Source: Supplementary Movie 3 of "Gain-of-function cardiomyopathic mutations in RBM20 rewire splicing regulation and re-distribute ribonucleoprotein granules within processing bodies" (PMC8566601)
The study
The authors edit RBM20 in human iPSCs from a healthy male donor (WTC11), differentiate them into cardiomyocytes, and compare wild-type, R636S mutant and knockout cells, including their contractility in three-dimensional engineered heart tissues.

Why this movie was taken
It illustrates the contractility assay. One tissue (iPSC-cardiomyocytes plus supporting HS27a human stromal cells in fibrin) is suspended between two silicone posts, one flexible and one stiffened with a glass capillary; the companion movie's description puts the flexible post on the left and the stiff one on the right. The tissue receives 2 Hz electrical field stimulation; the methods give biphasic 20 ms pulses in Tyrode's buffer at 37 °C, about 3 weeks after casting. The genotype is not stated. Single brightfield view, 2x, no fluorescent marker, real time at 66.6 fps (166 frames, about 2.5 s; described as 3 s). No scale bar; posts were made 8 mm apart, centre to centre.

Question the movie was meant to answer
How, if at all, do the tissue and the two posts move during 2 Hz electrical stimulation?

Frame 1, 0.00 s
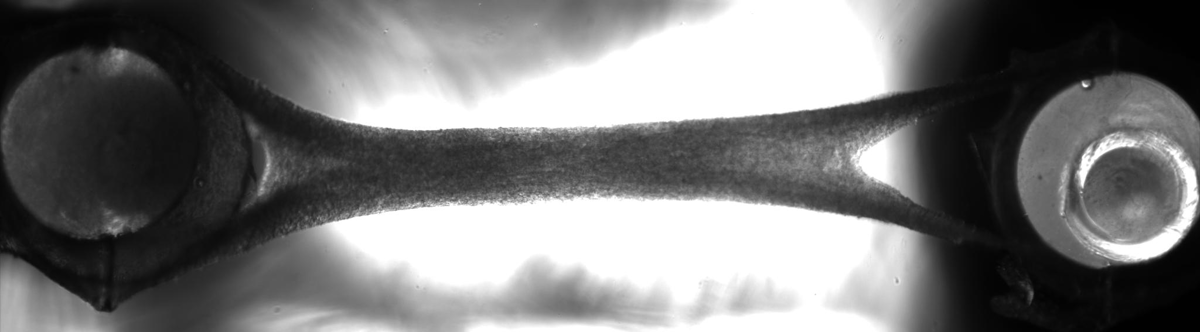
Cardiomyocytes derived from human iPSCs, together with HS27a stromal cells, have remodelled a fibrin gel into one strip of engineered heart muscle anchored around two silicone posts. The strip is dense enough to block transmitted light, and it narrows to a smooth-edged waist and splits into two arms that loop each post. This shape is expected when cells, probably stromal cells especially, pull the gel inward against fixed ends, so the tissue already bears passive tension. Faint lengthwise texture suggests alignment along the load, though sarcomeres cannot be resolved here.

In such muscle, a field pulse depolarises the membrane, calcium enters through L-type channels and triggers release from the sarcoplasmic reticulum, and myosin pulls on actin until calcium is cleared. Gap junctions normally help the cells fire together. RBM20 matters because it controls splicing of titin, which sets passive stiffness, and of calcium handlers such as CaMKIIδ and RyR2.

The bright ring inside one post fits the glass capillary that stiffens it, so shortening should mainly bend the plain post, turning force into displacement. Pacing at 2 Hz allows 500 ms per beat. The tissue is intact and attached at both ends, but one frame cannot show whether it is relaxed or mid-twitch.

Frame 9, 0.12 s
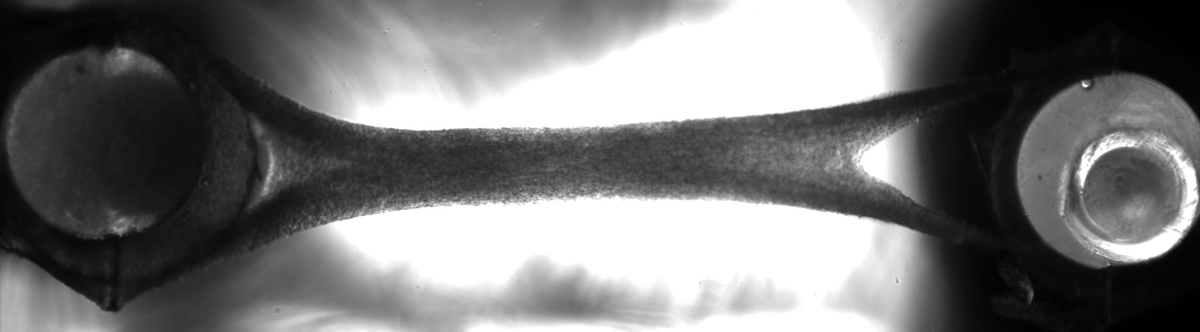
The muscle starts a twitch, so the opening frame most likely caught it at rest between beats. Until about 0.06 s neither post moves. The plain, flexible post is then drawn toward the tissue, slightly by 0.08 s and clearly by 0.09 s, carrying its tissue loop with it. By 0.12 s it has moved about 45 µm, roughly half a percent of the 8 mm span, taking the scale from the companion movie's bar and matching posts. The tissue fork beside the stiffened post also slides, about 10 µm, but toward that post: the two arms that anchor the strip there are shortening too. The capillary-stiffened post itself stays put, so net shortening of the whole tissue is expressed at the compliant end.

Movement begins along the whole strip within about 15 ms, which suggests that many cardiomyocytes are firing nearly together, with calcium release recruiting cross-bridges; stromal traction is far too slow to do this. Force must first take up slack and overcome post stiffness, so activation probably began slightly before visible movement. The pulse itself is not visible, so only the interval to the next twitch can test for 2 Hz capture. The peak cannot yet be identified.

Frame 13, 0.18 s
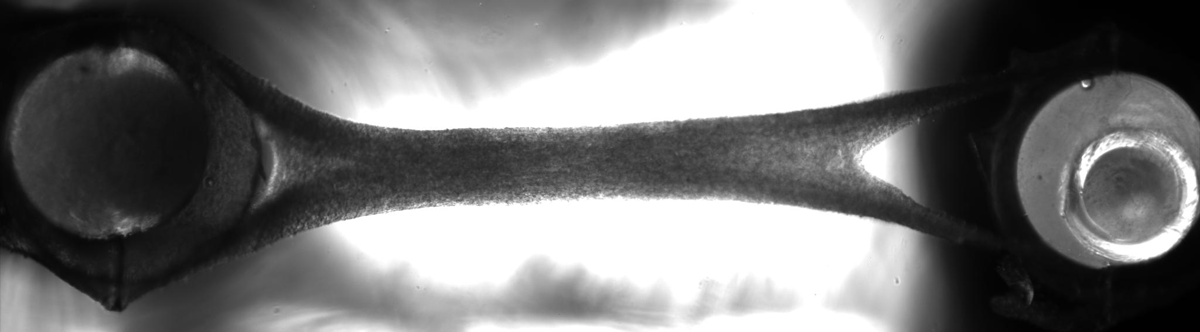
The muscle is still shortening, but more slowly, as the twitch approaches its peak. The flexible post moves about another 30 µm toward the tissue in 60 ms, bringing the total to about 76 µm, just under 1% of the span, and its last steps are less than half the size of those at 0.12 s. Its tissue loop travels with it. The fork at the other end has now slid about 22 µm toward the stiffened post, which itself gives by no more than about 1 µm. The middle of the strip moves by an intermediate amount, so shortening is spread along the tissue and not confined to the compliant end.

The slowing probably has two causes. The bent silicone pushes back harder with each micrometre, so the contraction is auxotonic, with load rising as the muscle shortens. Meanwhile, cross-bridge recruitment probably begins to level off as SERCA and the sodium-calcium exchanger clear calcium; in cardiac muscle generally, calcium peaks before force does. The post has not yet reversed, so this frame is not proven to be the peak, and relaxation has not visibly begun.

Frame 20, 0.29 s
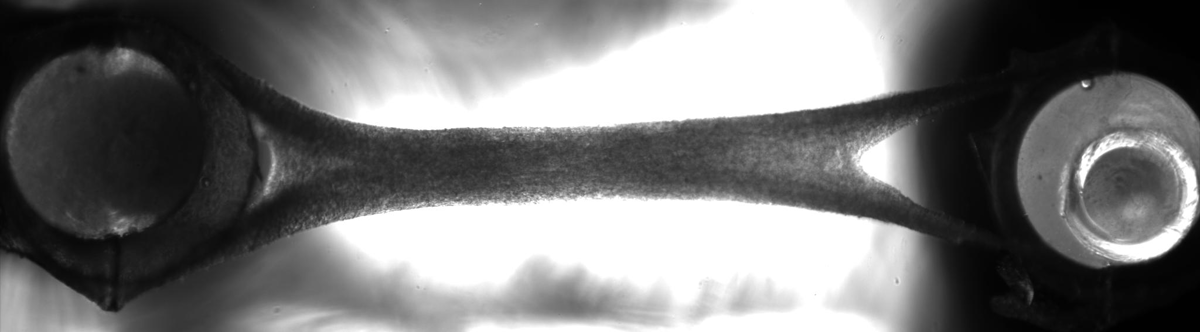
The muscle passes the peak of its twitch and begins to relax. The flexible post gains only a micrometre or two, turns around at about 0.20 s with roughly 78 µm of shortening, and is already moving back by 0.225 s, without a long plateau. By 0.29 s it has given back about 30 µm, some 40% of the twitch, so the muscle is still partly shortened. The fork near the stiffened post turns at about 0.19 s and has recovered about two-thirds of its smaller movement, while the stiffened post stays essentially still.

Peak shortening therefore comes roughly 0.13 s after movement began. The turnover is probably where cross-bridge detachment overtakes attachment: SERCA and the sodium-calcium exchanger lower cytosolic calcium, and calcium leaves troponin C. The bent silicone then recoils and re-lengthens the muscle as active force falls. The reversal is smooth, without a visible second pull, but the tissue by the stiffened post lengthens ahead of the flexible end. Either its cells relax sooner, or the still-contracting remainder of the strip stretches it. One twitch cannot reveal genotype or prove 2 Hz capture.

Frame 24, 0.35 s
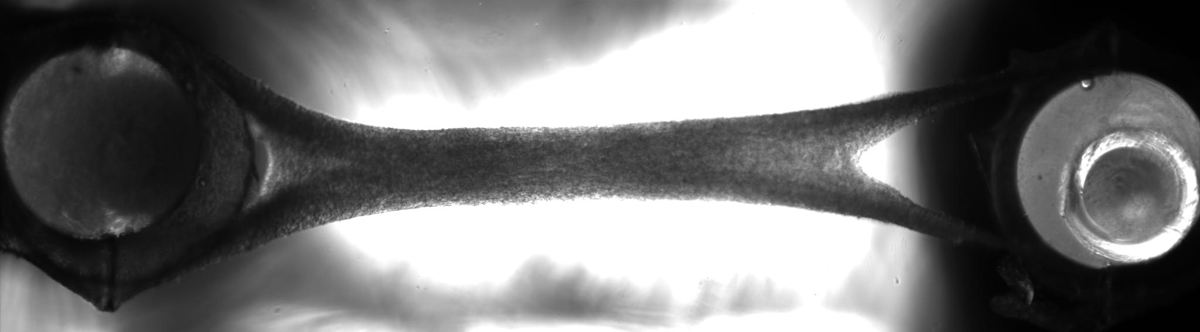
The muscle keeps relaxing and lengthening, with no pause and no second pull. The flexible post moves steadily back away from the tissue, giving up nearly another 30 µm in 60 ms, its loop returning with it. About three-quarters of the twitch is now undone, and the post is still moving. The fork beside the stiffened post, by contrast, is already back at its starting place by about 0.33 s, so the arms at the rigid end have finished lengthening while tissue nearer the flexible post is still short. The stiffened post has not visibly moved.

The muscle lengthens more slowly than it first shortened, at about 0.5 against 0.9 mm/s at their fastest. That asymmetry is common in cardiac muscle: calcium release switches on cross-bridges abruptly, whereas relaxation must wait for calcium removal, mainly by SERCA and the sodium-calcium exchanger, and for bound myosin heads to detach. The post's elastic recoil probably does the re-stretching, with the muscle's remaining active force and viscosity slowing it. If the beat follows 2 Hz, the next pull should start near 0.57 s, leaving about a fifth of a second to finish relaxing.

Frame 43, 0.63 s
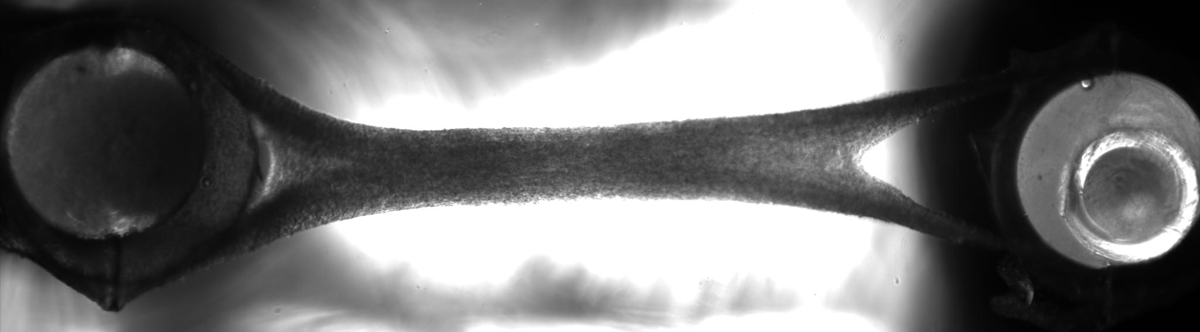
The muscle finishes relaxing, rests briefly, and then fires a second twitch. The flexible post gives back its last 20 µm or so, mostly by about 0.44 s, and then only creeps a few micrometres until 0.56 s. That returns it close to its starting position, so little active shortening remains between beats at this rate. Calcium has probably fallen low enough for most cross-bridges to detach, leaving the post's bend set by passive tension.

From about 0.57 s the post jerks toward the tissue again, reaching roughly 50 µm by 0.63 s, while the fork at the other end slides about 14 µm toward the unmoving stiffened post. This pull begins 0.5 s after the first, matching the timing expected for 2 Hz. It supports capture of each pulse, with recovered sodium channels and refilled calcium stores probably allowing another nearly synchronous release. Spontaneous beating at a similar rate is not excluded by a single interval.

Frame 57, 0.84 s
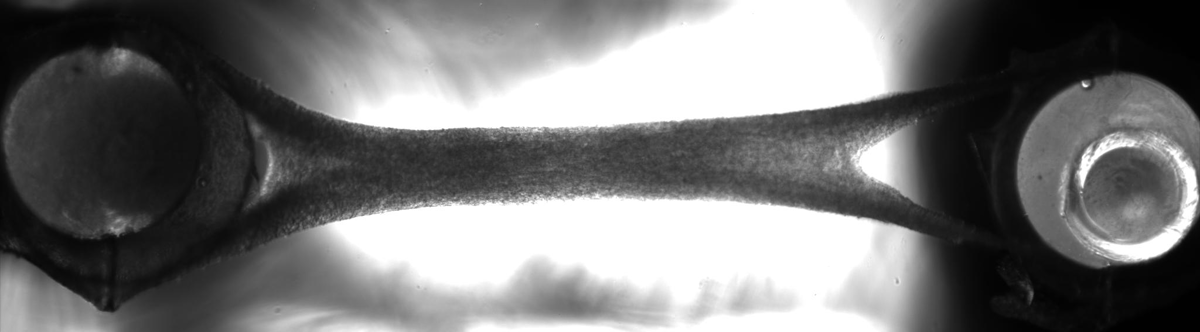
The muscle completes the second contraction and relaxes, closely repeating the first beat. The flexible post moves about another 25 µm toward the tissue after 0.63 s, turns around at 0.70 s, and then recoils steadily, giving back nearly 60 µm by 0.84 s. About three-quarters of the twitch is therefore undone, and the muscle is still partly shortened. The fork slides to about 22 µm and, as before, regains its resting place first, by about 0.83 s; the stiffened post stays essentially still.

The peak falls 0.5 s after the first, with the same size within about 1% and a similarly smooth decline. This extends the match to 2 Hz from the onset of the pull to the whole twitch. It suggests that the sarcoplasmic reticulum reloads enough between beats to release a similar amount of calcium, and that SERCA and the sodium-calcium exchanger clear it at a similar pace. The earlier lengthening at the rigid end also repeats, so it is a property of this tissue and its mounting and not a chance feature of one beat. No alternation of strong and weak beats is evident so far, though two beats cannot exclude it.

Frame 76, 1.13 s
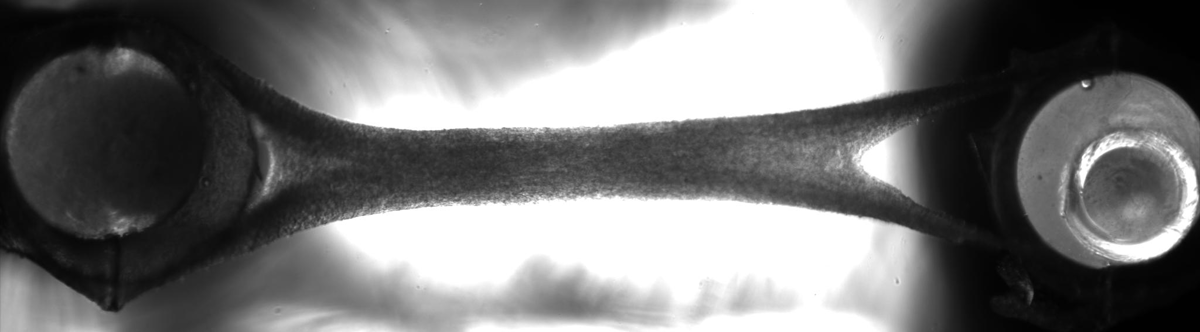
The muscle finishes its second relaxation, rests for a little over a tenth of a second, and begins a third twitch. The flexible post gives back its last 20 µm or so, mostly by 0.93 s, and stays nearly still through 1.06 s. It has moved about 10 µm by 1.08 s, and by 1.13 s it has been pulled nearly 50 µm toward the tissue. The fork slides about 13 µm the other way along the strip, toward the stiffened post, which stays put.

The third pull begins 0.5 s after the second, giving two matching intervals. This regularity strengthens the case for one-to-one capture at 2 Hz, although the pulses are not visible and steady spontaneous beating remains formally possible. The post again returns close to its earlier rest position, so shortening does not visibly build up from beat to beat. Cytosolic calcium is probably falling far enough in each cycle for most cross-bridges to detach before the next excitation, though calcium is not measured here. The third peak has not been shown yet.

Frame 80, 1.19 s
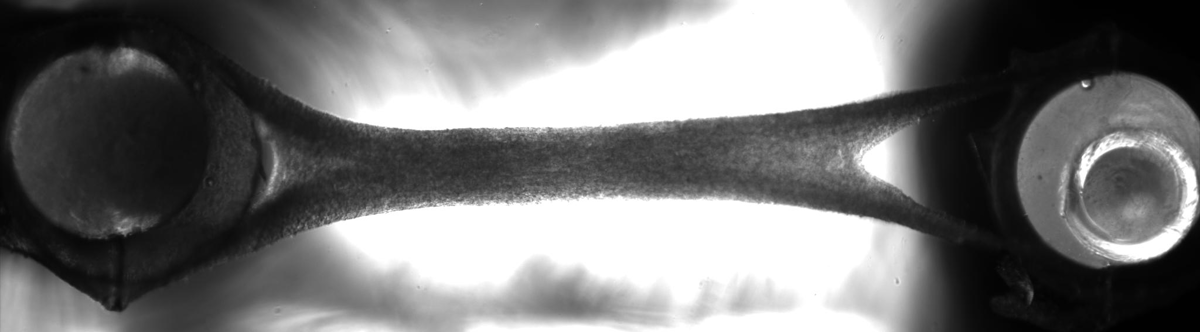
The muscle has almost finished shortening on its third twitch. The flexible post moves toward the tissue by about another 30 µm in 60 ms, but in shrinking steps, from about 11 µm per frame at first to about 3 µm at the end. This pull now totals about 77 µm from rest. The tissue loop travels with it, and the fork has slid about 22 µm toward the stiffened post, which stays in place. The post has not reversed, so the peak is not yet shown; the earlier beats would place it at about 1.20 s.

At nearly the same point in the first twitch, one second earlier, the muscle had shortened by almost the same amount. That argues against a large beat-to-beat change in strength so far. Probably each excitation triggers a similar calcium release and recruits a similar number of cross-bridges, whose pull is now nearly balanced by the increasingly bent silicone. The movie measures only displacement, so a small change in force or calcium could go unnoticed.

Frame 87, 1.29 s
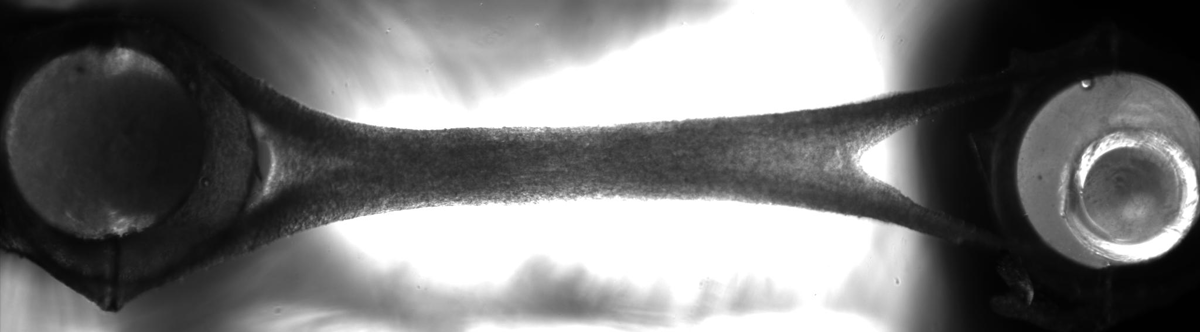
The muscle passes the peak of its third twitch and starts to relax. The flexible post gains only about 1 µm after 1.19 s, turns around at 1.20 s, and is clearly recoiling with its loop by 1.23 s. By 1.29 s it has given back about 33 µm, leaving the muscle still partly shortened. The fork has already regained about 70% of its smaller movement, again ahead of the flexible end, and the stiffened post stays in place.

This peak comes 0.5 s after the second and 1 s after the first, and the recoil matches the first beat at the same phase. Three peaks of the same size within about 1% give no sign of alternating strong and weak beats, which tend to appear when calcium stores reload incompletely. Calcium reuptake therefore probably keeps pace with this rate, although calcium is not measured. The brief turnover is probably where falling cross-bridge force balances the bent silicone before the post re-stretches the muscle.

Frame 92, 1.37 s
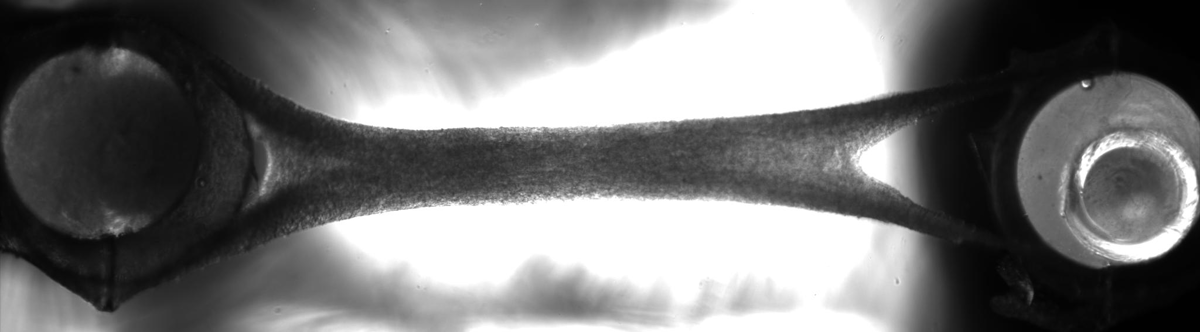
The muscle continues its third relaxation, lengthening smoothly without a pause or a second pull. The flexible post and its loop drift back by about another 30 µm over 75 ms, undoing more than four-fifths of the twitch. The fork returned to rest by about 1.34 s, and the stiffened post stays in place. The flexible end is not quite at rest, since earlier beats took until about 1.43 s at this phase.

This recoil follows the first two beats at the same pace, so relaxation, like peak shortening, repeats. Calcium removal and cross-bridge detachment therefore probably run at a steady rate from beat to beat. As active force falls, the post's recoil also weakens, and titin and matrix should increasingly resist re-stretch. RBM20 could influence both sides of this phase, through titin splicing and calcium handling, but without a comparison tissue, this time course cannot separate them or indicate genotype. If pacing holds, the next pull should begin near 1.57 s.

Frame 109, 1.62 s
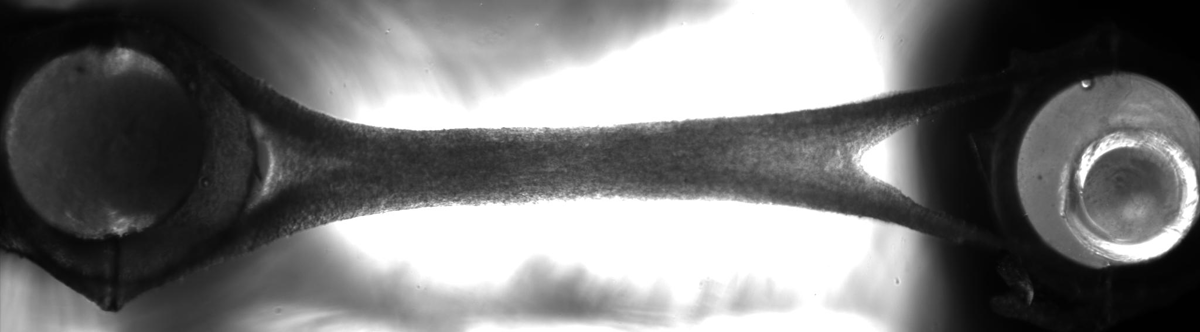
The muscle finishes its third relaxation, rests briefly, and fires a fourth twitch. The flexible post gives back its last 13 µm or so, mostly by 1.44 s, and stays nearly still near its earlier rest position until about 1.56 s. By 1.62 s it has jerked about 45 µm toward the tissue with its loop, and the fork has slid about 11 µm toward the stiffened post, which stays put.

The pull begins close to the predicted 1.57 s, giving three intervals of 0.5 s. Such regularity fits one-to-one capture, with the cells' sodium channels probably recovering before each pulse, though only a pacing-off recording or a rate change could exclude matching spontaneous beats. The repeated return to rest again argues against cross-bridge force building up between beats, as would be expected if diastolic calcium were rising. The fourth peak is not yet shown, so its strength cannot be compared.

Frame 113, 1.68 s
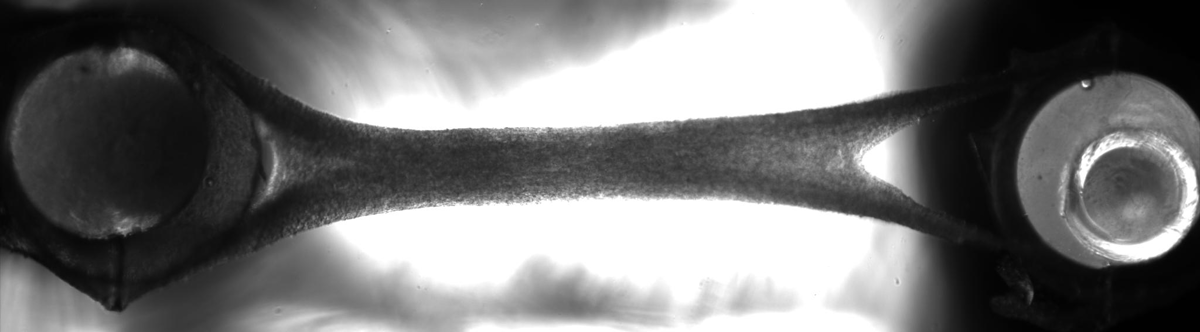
The muscle is close to the end of its shortening on the fourth twitch but has not yet peaked. The flexible post, with its tissue loop, moves toward the tissue by about another 32 µm in 60 ms, for a total of about 76 µm from rest. Its steps shrink to less than half over this interval, as rising silicone load and probably fading cross-bridge recruitment slow the muscle. The fork has slid to about 22 µm toward the stiffened post, which stays in place.

At the same phase, the first and third twitches had reached the same shortening within about 1–2 µm. The fourth excitation therefore probably releases a similar amount of calcium and recruits a similar number of cross-bridges. Neither the strengthening expected if calcium stores were still filling nor the weakening expected from incomplete recovery is evident so far, though four beats are too few to exclude slow drift. If the pattern holds, the muscle should peak at about 1.70 s.

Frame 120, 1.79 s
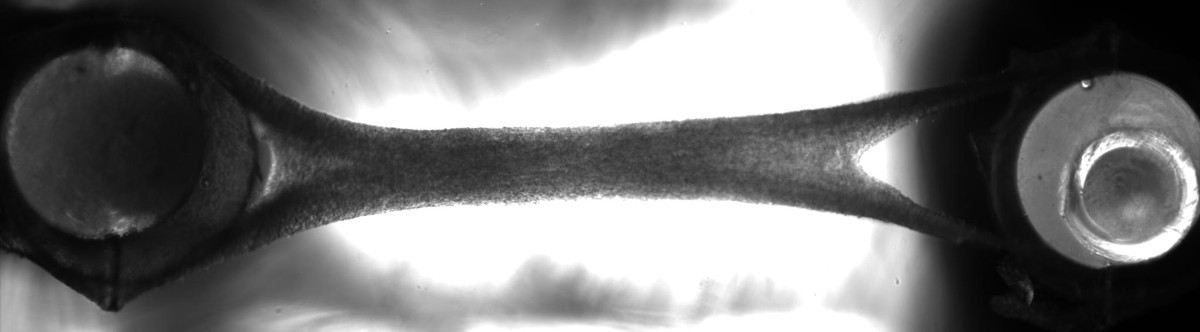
The muscle passes the peak of its fourth twitch and begins to relax, on the schedule set by the earlier beats. After 1.68 s the flexible post gains only another 2 µm or so toward the tissue, turns around at 1.70 s, and is recoiling with its loop by 1.73 s. By 1.79 s it has given back about 30 µm, so the muscle is still partly shortened. The fork by the stiffened post has recovered about two-thirds of its own movement, again leading the flexible end, and the stiffened post stays in place.

This peak falls 0.5 s after the third, and the early recoil matches the first and third beats at the same phase. Four peaks equal within about 1% make obvious strong-weak alternation unlikely over this short run. The duration of activation also appears steady, so calcium release and removal are probably balanced from beat to beat, although neither is measured and subtle drift would be missed.

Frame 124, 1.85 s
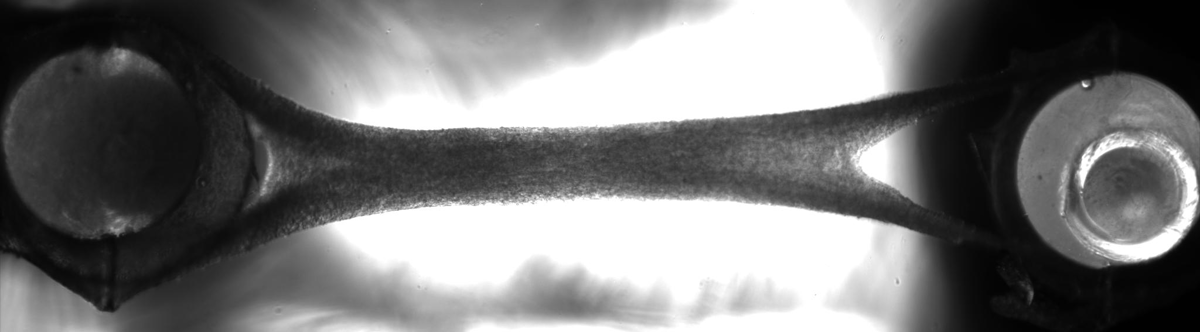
The muscle continues its fourth relaxation, re-lengthening without a pause or a second pull. The flexible post and its tissue loop recoil by nearly another 30 µm in 60 ms, so about three-quarters of the twitch is now undone. The fork is already back at rest by about 1.83 s, as in earlier beats, and the stiffened post stays in place. The flexible end is not yet at rest, since the post was still moving at this phase in earlier beats.

This recoil matches the first beat 1.5 s earlier, so relaxation shows no visible slowing across four beats. Relaxation needs ATP as much as contraction does: SERCA uses it to pump calcium, and myosin must bind it to release actin. Energy supply and calcium reuptake therefore probably keep pace with 2 Hz, at least over this short run, though neither is measured and slow fatigue would not show. On the established rhythm, the post should settle by about 1.94 s and the next pull should begin near 2.07 s.

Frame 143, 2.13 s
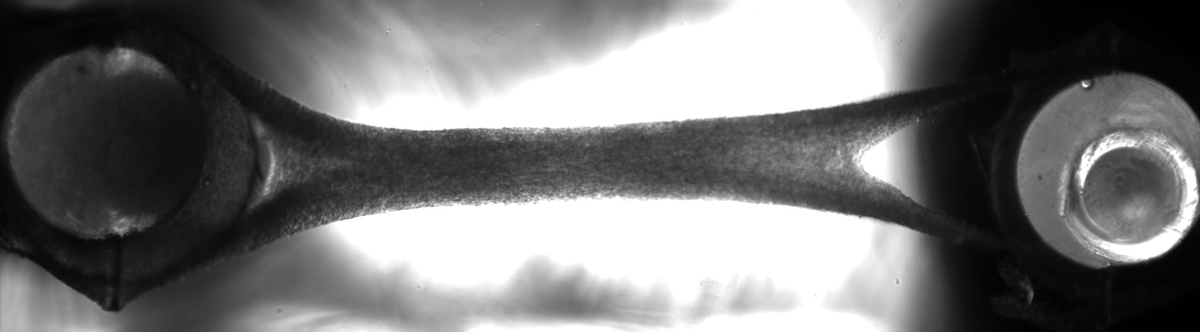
The muscle finishes its fourth relaxation, rests for a little over a tenth of a second, and fires a fifth twitch. The flexible post and its tissue loop give back very roughly the last 15–20 µm, mostly by 1.94 s, then stay nearly still through about 2.06 s. The post has moved about 12 µm by 2.09 s and about 53 µm by 2.13 s, while the fork slides about 14 µm toward the stiffened post, which stays put.

The pull begins at the predicted 2.07 s, giving four intervals of 0.5 s with no visible dropped or extra beat. iPSC-cardiomyocytes have weak IK1 and can fire on their own, averaging about 71 beats per minute in one study of single cells [PMC10105952], and the companion movie's spontaneously beating tissue is also slower than 2 Hz. So the field pulses are probably overriding any intrinsic pacemaking, although this tissue has no unpaced control. The return to rest again suggests that most active force is lost before each excitation. The fifth peak is not yet shown.

